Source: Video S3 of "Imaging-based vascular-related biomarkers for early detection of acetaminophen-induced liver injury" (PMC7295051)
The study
The authors examine how an overdose of APAP, a common painkiller, affects endothelial cells and the small blood vessels of the liver, using mice, cultured human cells and several imaging methods.

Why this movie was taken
It is one of a set of tube formation assays comparing untreated and APAP-treated cells. Human SK-HEP-1 cells (described by the authors as hepatic endothelial cells; red, CellTracker Red CMTPX dye) were mixed in equal numbers with human endothelial colony forming cells (ECFC; green, GFP) and seeded on a layer of diluted Matrigel. Yellow is overlap of red and green. According to the supplement, this is the 40 mM APAP condition; the main text numbers the videos slightly differently, so the dose (40 or 20 mM) is not fully certain. Single panel, live fluorescence microscopy at 37 °C, one frame every 30 min up to 12 h (25 frames). No scale bar or clock is printed.

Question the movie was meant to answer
How do the two cell types arrange themselves on Matrigel over time in the presence of APAP, and do they form vessel-like networks?

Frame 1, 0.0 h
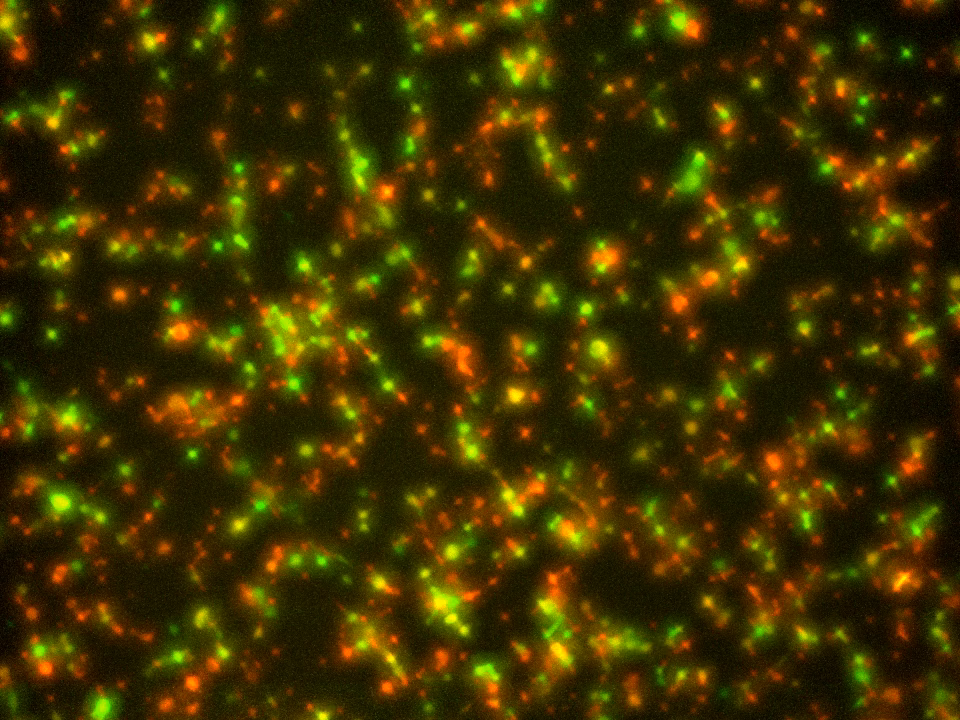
Two human cell populations share this Matrigel layer: SK-HEP-1 cells, carrying CellTracker CMTPX, and GFP-expressing ECFCs, progenitors with strong vessel-forming capacity. The authors treat SK-HEP-1 as hepatic endothelium, but its identity is disputed: the cells form tubes, yet one study could not detect CD31 or VE-cadherin (CD144) and found mesenchymal stem cell traits (PMC4206444). On basement-membrane matrix, endothelial cells normally attach through laminin- and collagen-binding integrins, stop spreading as a sheet, and pull on the gel with actomyosin. Tension in the matrix and contact between neighbours then guide them into cords that close into a polygonal mesh within hours. This reflects migration and rearrangement much more than division. The supplement describes the SK-HEP-1 cells as the APAP-treated partner; whether the ECFCs also meet the drug is not stated. APAP could interfere by harming the cells, since its reactive metabolite NAPQI depletes glutathione where CYP enzymes produce it, or by changing adhesion and motility. How much NAPQI these cells make cannot be judged here.

At this point the cells are attached or settling but not yet organised. Most are compact and rounded, alone or in small clumps, with both types intermixed and no sign of sorting. Some have already joined into short chains, and a few extend thin processes toward neighbours, so early contact and polarisation have begun, probably before imaging started. No closed meshes exist. Spots positive for both labels most likely mark cells touching or stacked, blurred together by out-of-focus light, rather than fused cells. Rounding this early is normal after seeding and does not by itself indicate APAP toxicity.

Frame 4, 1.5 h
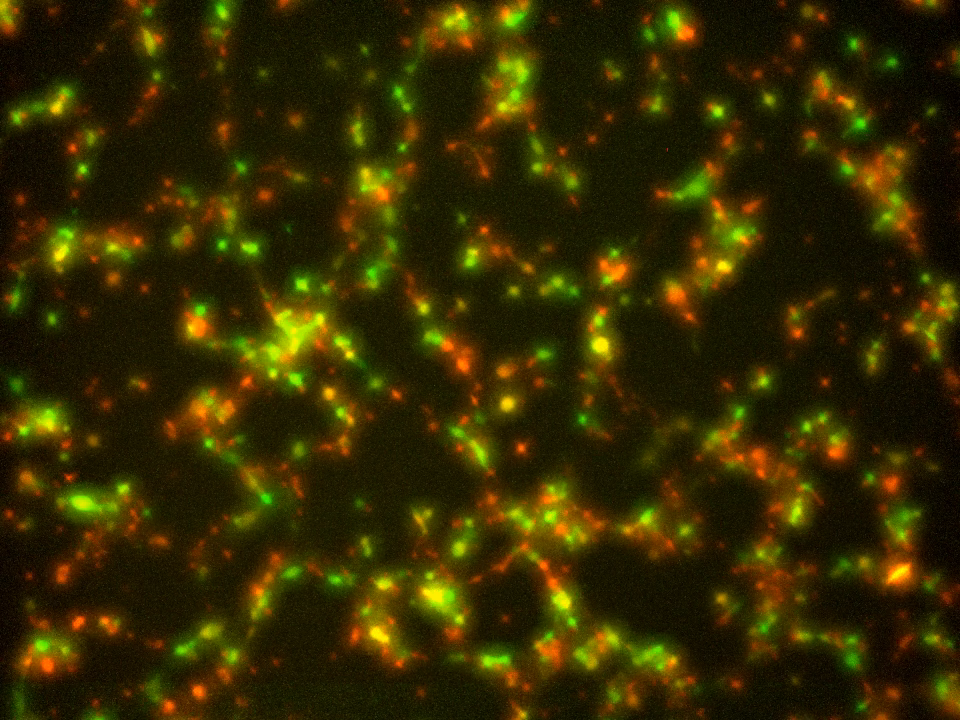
The two cell types are now pulling together into shared cords and clumps, the first step of network assembly. Scattered cells have drawn into neighbouring clusters, leaving wider cell-free gaps, and this gathering runs at a nearly even pace through the 1.5 h. Whole groups shift and tighten together, which suggests that actomyosin traction, carried through the gel and cell contacts, adds to individual crawling. CMTPX-labelled SK-HEP-1 processes span some gaps, including a straight bridge that starts at a bright mixed clump. By 1.5 h its far end has joined the cells that form the central junction, while its near end has drawn off the clump and leaves a small gap. Such bridges could guide cells and carry tension.

SK-HEP-1 cells and ECFCs remain mixed within the same cords, so adhesion between the types seems sufficient to keep them from sorting. Cords begin to border partly enclosed spaces, but most are broken and many rounded cells remain isolated. APAP treatment has therefore not blocked motility or contact so far. Whether it slows them cannot be judged from this movie alone, and injury through NAPQI, if it occurs, would probably take longer to show.

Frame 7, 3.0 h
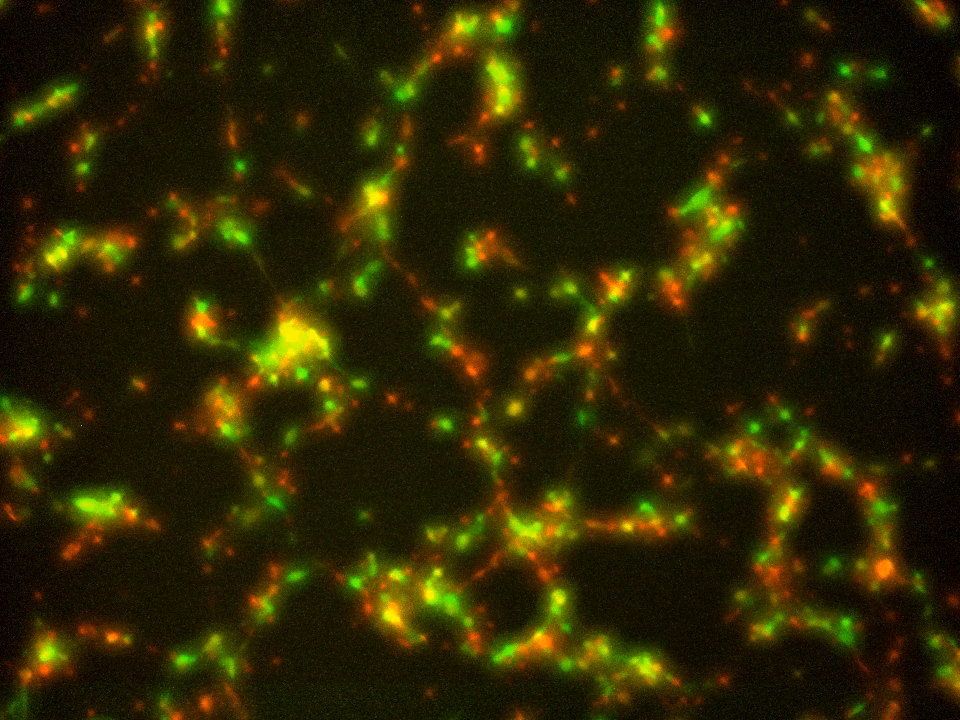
The mixed cords are now tightening under tension, and this both closes loops and breaks weak links. Below the central junction, SK-HEP-1 cells and ECFCs draw into a nearly complete ring around a cell-free space, with the earlier SK-HEP-1 bridge still forming part of its wall. Another group arches over a second space and almost encloses it. A loose side branch becomes a narrow, straight cord, as expected when actomyosin pull aligns cells along a shared line of tension.

Elsewhere, cells retract into their own clusters. One chain in the upper middle separates into two groups, and a large mixed clump rounds up, its greater label overlap probably reflecting cells stacking in depth. Contraction there seems to outpace the making of new contacts. Thin processes still span some gaps, so those links may yet strengthen or snap. The cells remain contractile and adhesive under APAP, but the network is patchy; whether the drug favours clumping needs the untreated comparison.

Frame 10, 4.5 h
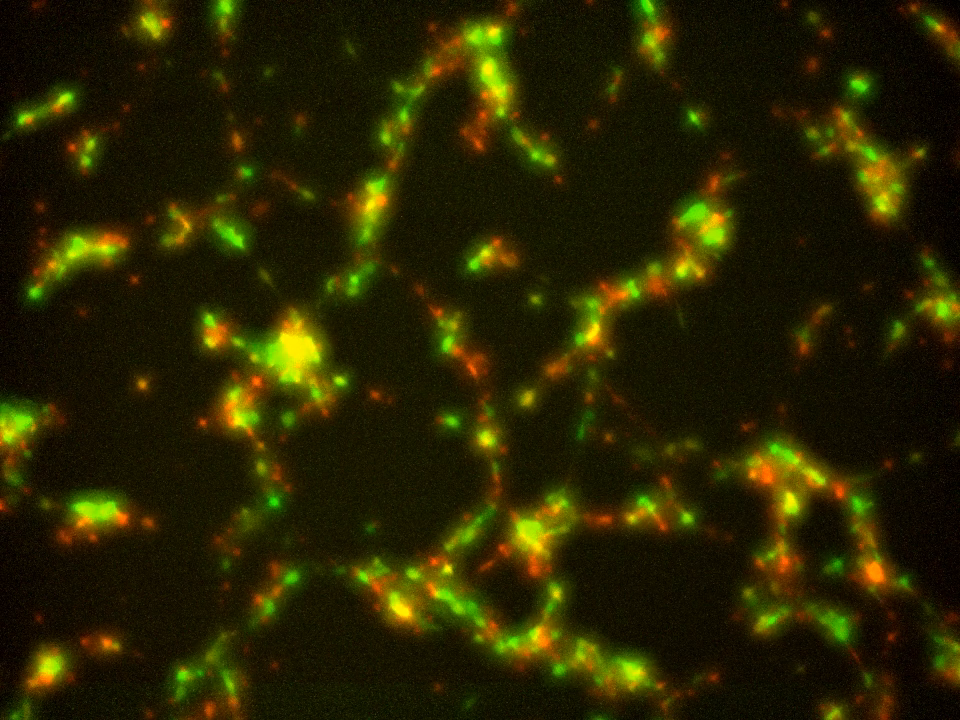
The endothelial cells are now consolidating their network, with loose neighbours fusing into continuous cords while weakly held links thin or give way. Right of centre, two mixed groups close the gap between them by about 4.0 h and stay joined, their facing SK-HEP-1 cells and ECFCs making the contact. Over the right-hand arch, rounded ECFCs collapse a small opening and lengthen into a straight strand, which probably reflects junction formation and alignment under shared tension. The upper arch and a far-left group also compact into smoother cords.

Tension is also rerouting connections. The chain descending to the central junction now runs mainly into a diagonal ECFC-rich cord, while the old SK-HEP-1 bridge shortens and no longer clearly spans its gap, leaving that ring less securely closed. The branch beside the junction thins as its cells bunch at the far end. Shape change and contact formation therefore continue under APAP, with no clear widespread cell loss, but many islands remain unconnected.

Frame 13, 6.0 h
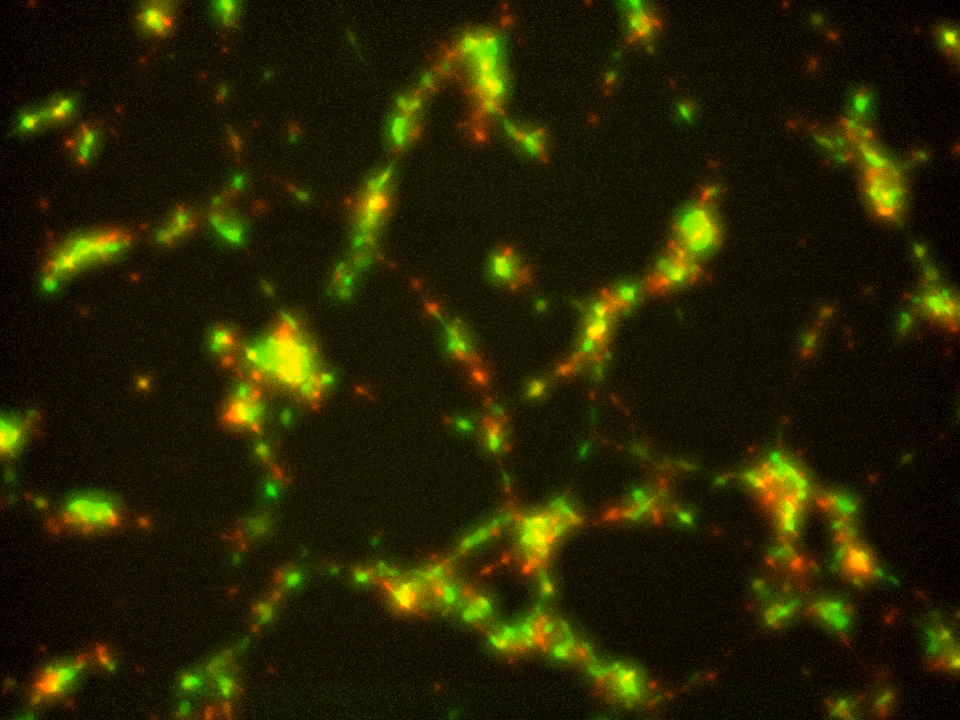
The endothelial network is now contracting more than extending: its cells shorten and thicken existing cords while few new links form. In the right-hand arch, SK-HEP-1 cells and ECFCs gather from a broad slanting roof into a compact clump, and the two limbs draw closer, narrowing the space between them. The ring below the central junction tightens in the same way and loses roughly half of its remaining opening. This is probably continued actomyosin pull in a structure too weakly anchored to resist it. The end of the cord above and a small isolated mixed island also round up, favouring cell-cell cohesion over spreading.

Where cords are held at both ends, tension straightens them instead. Loose ECFCs at the foot of the upper arch align into its left limb, and the diagonal ECFC-rich cord now meets the central junction, closing the ring on that side even as its opening shrinks. The junction's SK-HEP-1 link to its right-hand branch thins as cells bunch away from it. Movement is slower than in the first hours, but slowing is expected as networks settle, so it does not by itself show APAP injury.

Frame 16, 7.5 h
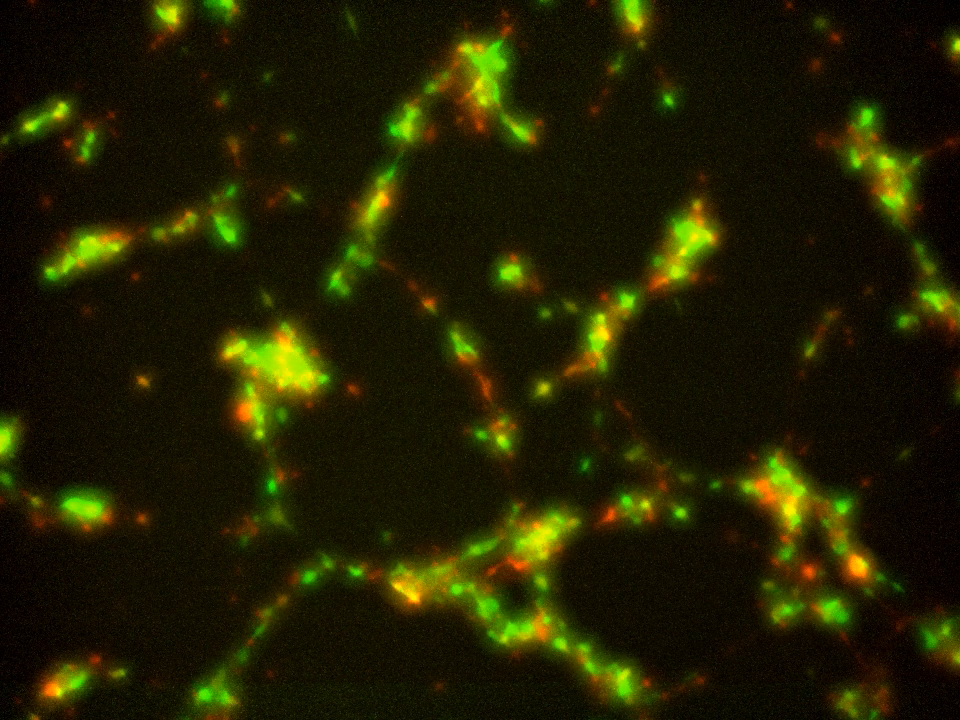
The network is trading connections as it contracts, losing two links at the central junction and gaining one to its left. The descending chain joined the junction by a thin strand at 6.0 h. By 6.5 h that strand has parted, leaving a short stub on the junction, while the chain's lower SK-HEP-1 cells and ECFCs bunch together. Over the same half hour the junction's thinned link to its right-hand branch also gives way, and the SK-HEP-1 cell at the branch's near end draws back. Tension probably exceeded what so few cells could hold, so the spaces beside the chain and above the branch are open again.

To the left, ECFCs and SK-HEP-1 cells close up the sparse stretch between the lower-left branch and the central cord, making a thin, nearly continuous line as the branch's far end compacts. An ECFC on the chain below the large clump spreads toward this line without reaching it. The clump itself draws in its small neighbour, and SK-HEP-1 cells lengthen along the ring's inner edge as its opening shrinks again by more than half. These cells still elongate and join, but slowly, and contraction keeps breaking weak links.

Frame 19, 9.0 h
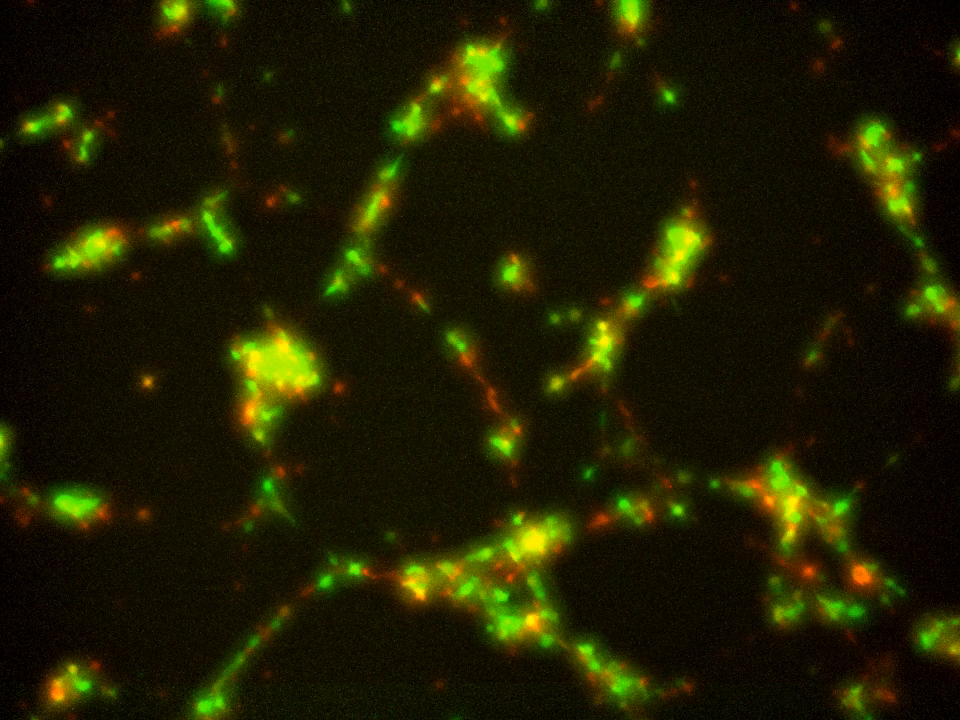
The small ring below the central junction finishes collapsing under its own contraction, the end of a steady narrowing over the preceding hours. Only a small opening was left at 7.5 h; SK-HEP-1 cells and ECFCs on opposite walls then draw together until the centre is largely filled by 8.5-9.0 h, turning a loop into a thick mixed node. Label overlap brightens at the node's upper end by 8.5 h, probably because cells pile up in depth. As the node tightens, its lower-right branch narrows to a thin neck. The right-hand arch's outer limb also parts, its upper cells joining the compact roof and leaving an SK-HEP-1-rich cluster below.

Anchored cords respond differently: the lower-left branch straightens into a smooth line, and SK-HEP-1 cells in the descending chain stretch into a thin strand between two clusters. A process at that chain's lower end points toward the junction, but the gap remains. The ECFC below the large clump extends a pointed process without making contact. These cells still generate force and change shape, yet contraction removes meshes faster than new links close them.

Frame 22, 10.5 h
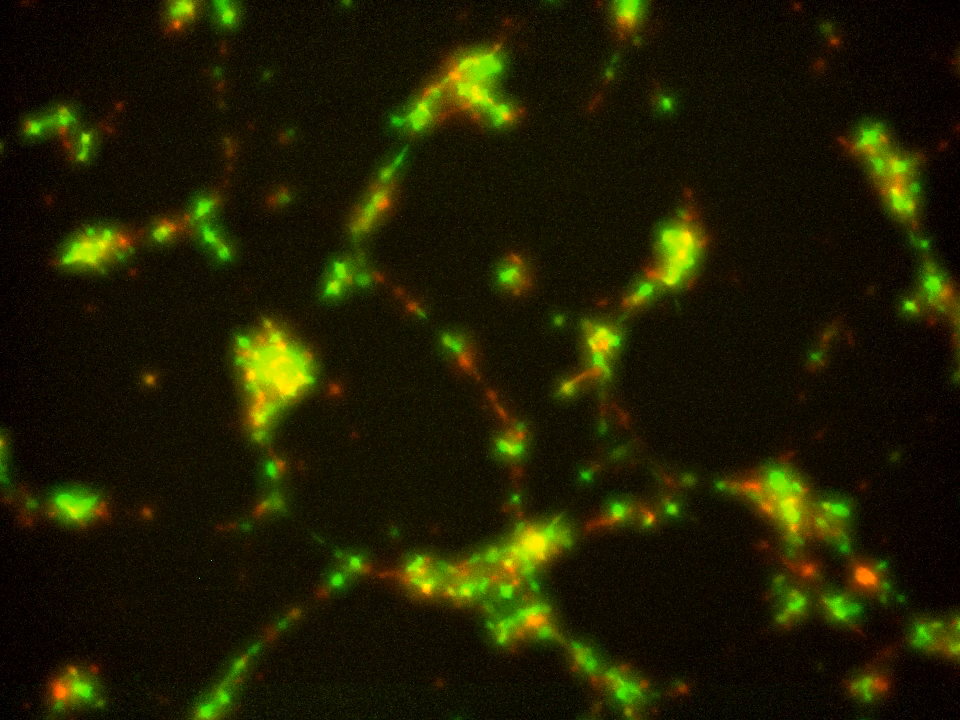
Cells on both sides of the link lost at the central junction are now reaching out to re-form it. The descending chain's SK-HEP-1-labelled process persists while a small ECFC on the junction's upper edge moves out to meet it. By 10.0-10.5 h they make a thin, beaded, nearly continuous line, though a firm junction cannot be confirmed. A failed link can therefore still draw a repair attempt when cells remain on both sides.

A second attempt stalls. From 9.5 h an ECFC on the lower-left branch extends a fine process toward the ECFC below the large clump, but by 10.0 h that cell has withdrawn its own pointed process and the gap remains. Such probing may follow matrix tension or secreted cues, neither visible here.

Elsewhere contraction continues slowly: the upper arch's left limb thins above its foot as cells bunch there, and the lower-left branch becomes sparser near its bend. The cells still probe and reconnect without obvious widespread loss, but the network is mostly settled into clumps and fragile strands.

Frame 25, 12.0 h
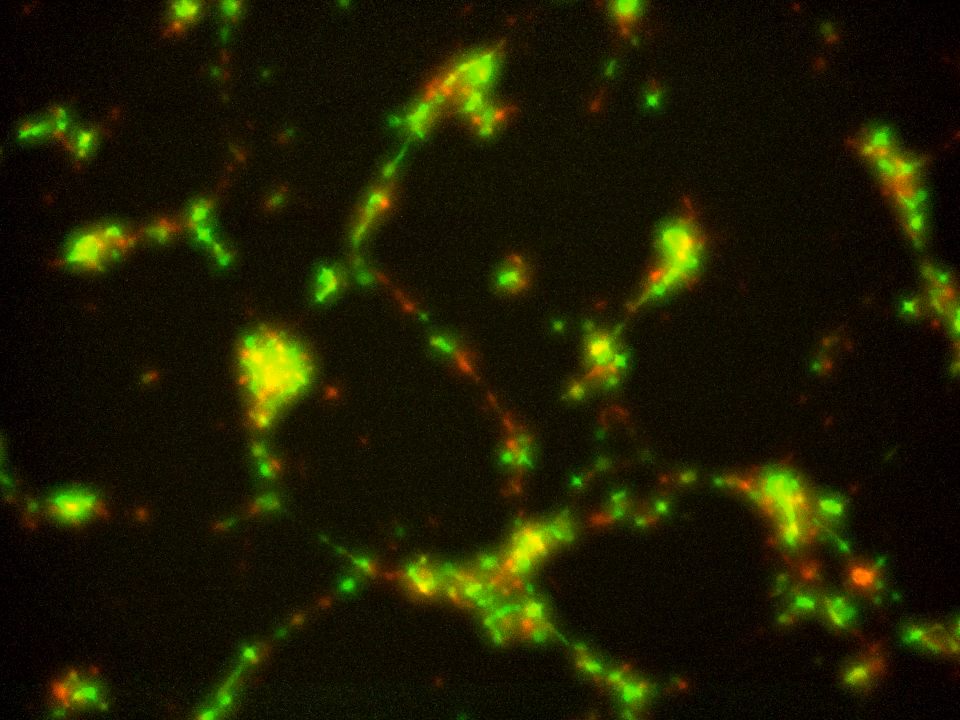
The repair at the central junction fails when its bridging ECFC loses its GFP signal. That small cell climbs farther into the gap until 11.0 h, then within half an hour its bright compact signal drops by about 70% at the same spot, leaving a faint smear beside SK-HEP-1 label and a gap above the junction. The cluster above gains no extra ECFC, so the cell did not simply join it. Sudden leakage of GFP from a dying cell is a likely reading; flattening or leaving the focal plane is possible.

Elsewhere, cells bunch at the ends of cords and draw the middles into threads. The right-hand roof rounds up with a tapering tail toward the cluster below, and the node's lower-right neck becomes a fine strand. At the upper arch's foot, ECFCs shift away from the cord, which still runs into the descending chain. Probing persists: the lower-left ECFC's process strengthens toward its neighbour below the large clump, still without clear contact.

After 12 h the cells remain motile and contractile without obvious mass loss, but form mixed clumps and fragile cords rather than a closed mesh. The companion untreated SK-HEP-1 and ECFC movie still holds a connected mesh with several closed loops at 12 h. It began more densely covered, so an APAP effect is suggested, not proven; lumens cannot be assessed here.

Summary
Endothelial cells build networks on Matrigel by adhering, crawling and pulling on one another and on the gel. Whether a mesh forms depends on new contacts outpacing contraction. At 0 h, SK-HEP-1 cells and ECFCs lie intermixed, mostly rounded, with a few short chains. By 1.5 h they have gathered into shared cords, leaving wide cell-free gaps. By 3.0 h they nearly close a ring below the central junction and partly enclose other spaces. Fusion of neighbouring groups continues to about 4.5 h, but contraction runs throughout: the ring's opening falls to about half of its 1.5 h size by 4.5 h, a fifth by 6.0 h, and is largely filled by 8.5-9.0 h. The right-hand arch compacts from 4.5 h, and the central junction loses its links to the descending chain and to its right-hand branch by about 6.5 h. Cells reach across the chain's gap at 10.0-10.5 h, but the bridging ECFC abruptly loses its GFP signal between 11.0 and 11.5 h and the repair fails. Cords held at both ends straighten, while poorly held groups round up. Probably actomyosin tension drives both outcomes. Most cells remain motile to the end.

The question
Largely answered for arrangement, only suggestively for APAP. The two types assemble together, sharing cords and clumps without obvious sorting (3.0-12.0 h). They form a partial, transient vessel-like pattern, best around 3.0-4.5 h; by 9.0-12.0 h compact clumps, open cords and thin strands remain rather than a closed polygonal mesh. Adhesion, movement and contact between types were not abolished. In the companion movies at 12 h, untreated and 20 mM SK-HEP-1 co-cultures each hold about nine tenths or more of their cell-covered area in one connected piece with about four closed gaps; here, at the same brightness cut-off, the largest piece holds about a fifth and no gap is closed. That fits APAP weakening the network. But this field began with less cell cover (about 46%, against 55% and 62%), and sparse seeding alone fragments endothelial networks (PMC12492523). An untreated HUVEC co-culture that began at similar cover also ended fragmented. One field per condition cannot separate drug from density. The supplement lists this movie as 40 mM APAP-treated SK-HEP-1 cells; the dose label and the ECFCs' exposure remain uncertain, and lumens cannot be assessed.

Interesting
1. Loops collapse while anchored cords straighten (1.5-9.0 h). The untreated co-culture also contracts but keeps several loops, so contraction alone is not the defect; too few cells or weak anchorage to the diluted gel may be. The pattern is clear, the cause a guess. Test: traction microscopy, matched seeding densities, graded Matrigel stiffness and low-dose blebbistatin, with and without APAP.

2. Separate CMTPX spots become scarcer, and CMTPX falls by about a third relative to GFP. Spots also become scarcer in the untreated SK-HEP-1 movie, where the relative fall is only about an eighth, but untreated HUVECs show a fall as large as here. The trend is therefore not a specific sign of APAP: cells are absorbed into clumps, and dye fading, dilution or loss of labelled cells may add to it. Test: stable nuclear reporters, a death dye, swapped labels and confocal stacks.

3. ECFCs probe gaps without securing them: one loses its GFP in mid-gap by 11.5 h, and the lower-left process makes no clear contact by 12.0 h. The first may be a single cell death at a strained bridge; equally abrupt GFP losses are no commoner here than in the untreated movie. Junction maturation may also be limiting, since VE-cadherin was not detected in SK-HEP-1 cells in one study (PMC4206444). Confidence is low, from two sites. Test: live junction reporters suited to each cell type, with a death dye, at minute intervals, with controls and glutathione rescue by N-acetylcysteine.

